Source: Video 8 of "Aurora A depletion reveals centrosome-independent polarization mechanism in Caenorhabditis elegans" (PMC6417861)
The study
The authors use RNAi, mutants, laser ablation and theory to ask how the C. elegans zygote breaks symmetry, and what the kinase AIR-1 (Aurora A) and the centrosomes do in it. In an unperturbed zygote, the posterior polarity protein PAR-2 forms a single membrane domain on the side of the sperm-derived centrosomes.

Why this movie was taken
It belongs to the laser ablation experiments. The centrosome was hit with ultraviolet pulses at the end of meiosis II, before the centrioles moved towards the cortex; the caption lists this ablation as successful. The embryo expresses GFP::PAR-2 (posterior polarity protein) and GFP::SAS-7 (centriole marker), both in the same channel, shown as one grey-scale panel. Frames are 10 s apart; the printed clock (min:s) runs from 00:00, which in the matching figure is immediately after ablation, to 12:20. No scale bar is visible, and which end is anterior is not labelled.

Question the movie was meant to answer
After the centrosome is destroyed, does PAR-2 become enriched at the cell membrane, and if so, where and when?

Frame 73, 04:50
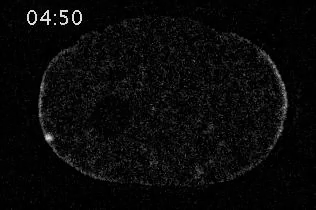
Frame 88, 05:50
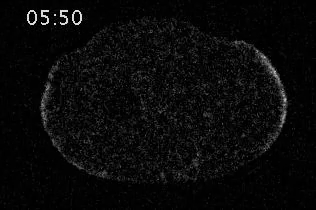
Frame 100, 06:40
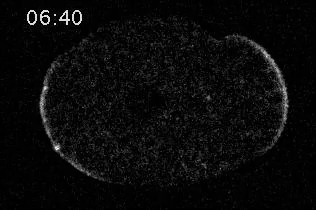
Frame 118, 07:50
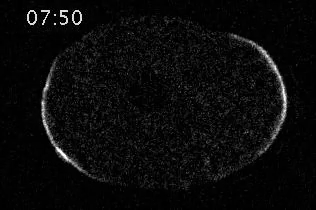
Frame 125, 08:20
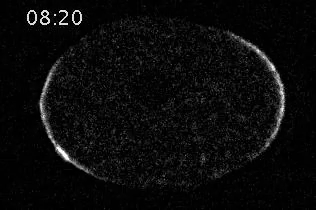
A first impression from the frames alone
The polar-body-site spot and the later bright patch may be one cortical mark that moves against the rotation of the PAR-2 domains and ends at a domain edge. Seen: the compact spot beside the maternal pronucleus (03:30–05:10) weakens at 05:40–06:20 but stays roughly traceable. It leads by position to the spot at 06:40, the streak at 07:40 and the patch at 09:50–12:20. By eye the path is gradual and runs along the outline away from the pole toward mid-cell, by very roughly a seventh of the embryo's length. Over the later part, the pronuclear domain's edge on this flank retreats toward the pole until it coincides with the mark, at about 11:10. The notes treated the spot and patch as separate or stationary. Known: in normal zygotes cortical flow carries material out of the PAR-2 region. Inference: the mark may report local pole-to-equator cortical flow while the PAR-2 boundary moves the opposite way. The boundary would then not be simply carried by cortex and may stop, or be pinned, at the mark. Rigid in-plane rotation cannot explain opposite motions. Continuity around 05:50 is the weak point.

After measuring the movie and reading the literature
Bright spot slides as PAR-2 domain shifts
In one filmed worm egg whose centrosome was destroyed, a bright spot near the site where the egg's polar bodies form crept away from the pole while the nearby edge of the polarity-protein patch drew back the other way, until edge and spot met.

What could not be tested comes first. There is one ablated embryo, no myosin channel, no membrane label for the mark and no z-stack, and my attempt to read flow from membrane texture failed. Mechanism is therefore inference.

What is seen, in 1 of 1 ablated embryo filmed: after the centrosome was destroyed a PAR-2 domain formed at each end, as in six of the paper's nine ablated embryos. Unrolling the membrane at 75 time points shows a narrow bright track on the maternal-pronucleus side. It starts as a rod pointing inward, becomes a spot, and later lies as a flat arc. From 4 to 12 min it travels about 52 pixels, a fifth of the embryo's length, away from the pole; before that it moved slightly toward the pole. For about 50 s near 05:50 it is lost in noise, then reappears about 9 pixels further on. One object is likely, not proved.

On the same flank the dim PAR-2 edge draws back by about 16 pixels, mostly between 9:30 and 11:00; at a stricter threshold only 8. What remains as the border is the patch. Two other edges move clearly in the same sense as this retreat; the fourth does so only after about 10:30. So the mark moves against most, not all, of the domain edges. Image drift cannot explain that.

An ordinary account fits about as well as anything: a meiotic remnant slides while the domain recentres. The left domain starts 29 pixels off its pole and ends on it, and the paper describes such relaxation, with anterior domains starting further off. Against it, the right domain runs past its pole, so only one of two domains fits, and most of the left shift is growth at the far edge.

Identity is uncertain. The air-1(RNAi) movie has a similar rod, but it retracts at the pole. The failed ablation has a blob that drifts without any PAR-2 domain, which weakens the mark as a flow reporter. The paper calls polar bodies immobile. None of four other movies repeats the full pattern.

Pinning rests on about 70 seconds, one flank, a border defined by the mark itself and an apparent focus change at 11:10. I give it little weight.

The nearest paper I opened is the source itself. What is left as new is a single track of the mark relative to the edge. In six searches and the passages read I found no description of it. Myosin and membrane markers in volume, in several ablated embryos, would settle it.

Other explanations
The probabilities are not exclusive.
External polar body sliding under the eggshell, so not a flow reporter: ~45%, compatible with part (1). For: bulge becomes a flat arc within 10-20 s; video 9's blob moves with no PAR-2 domain. Against: smooth path, little radial offset from the membrane.
Two unrelated marks: ~20%. For: contrast at noise ~05:50, new shape and length at 07:40. Against: no competing spot; the trajectory joins smoothly.
Embryo rolling or focus change: ~20%. For: jump at 11:10, shape switches. Against: negligible image drift; in-plane rotation cannot move mark and edges oppositely. Rolling about the long axis is not excluded.
Boundary pinned at the mark: ~7%. For: near edge stays at -83 to -86 px after 11:00 while the other three keep moving. Against: ~70 s, 1 flank, 1 embryo; the mark itself sets the threshold edge; focus change coincides; the domain is by then centred.
Cortical flow opposite to the boundary: ~15%. For: opposite motions. Against: domain texture gave zero shift at 6-10 min (unreliable); no flow marker.
Tracking artefact: <5%.

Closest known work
Nearest: PMC6417861 (source, opened in passages). Same: anterior PAR-2 domain starts off-centre and relaxes to the pole; pole-to-centre flows. Differs: no tracking of a meiotic remnant against the edge; relaxation plots are control and air-1(RNAi), not ablated embryos. Left as new: one track of the mark relative to the domain edge in one ablated embryo.
PMC6584329 (opened in passages): maternal-pole, bipolar and misaligned PAR-2 domains on loss of AIR-1 or PLK-1; no moving remnant in the passages read.
PMC11581207 (opened in passages): second polar body lies against blastomeres and is later engulfed; no PAR-2 or zygotic motion in the passages read.
PMC10238861 (abstract only): anterior and posterior PAR proteins have similar advection velocities.
PMC9799973 (abstract only): Aurora A, centrosomes and flows set ECT-2 asymmetry.
PMC6803361 (abstract only): rotational cortical flow in compressed embryos, at cytokinesis.

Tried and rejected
First threshold segmentation left dark gaps at the poles and failed on video 9; replaced by dynamic-programming outlines. Texture cross-correlation for flow: zero shift at 6-10 min in the left domain, low and inconsistent after; it does not support flow and is too weak to exclude it. Near-edge position before ~5 min is unstable, and the 60% level jumps when it catches the patch. Peak/pole ratios before ~4 min are meaningless. A script failed and was rerun as a check. Video 2's orange spot at the anterior domain edge was rejected as a repeat: an NMY-2 cluster arising near the edge, not the polar rod. An earlier draft said all four edges shift together; the numbers support three of four for most of the period.

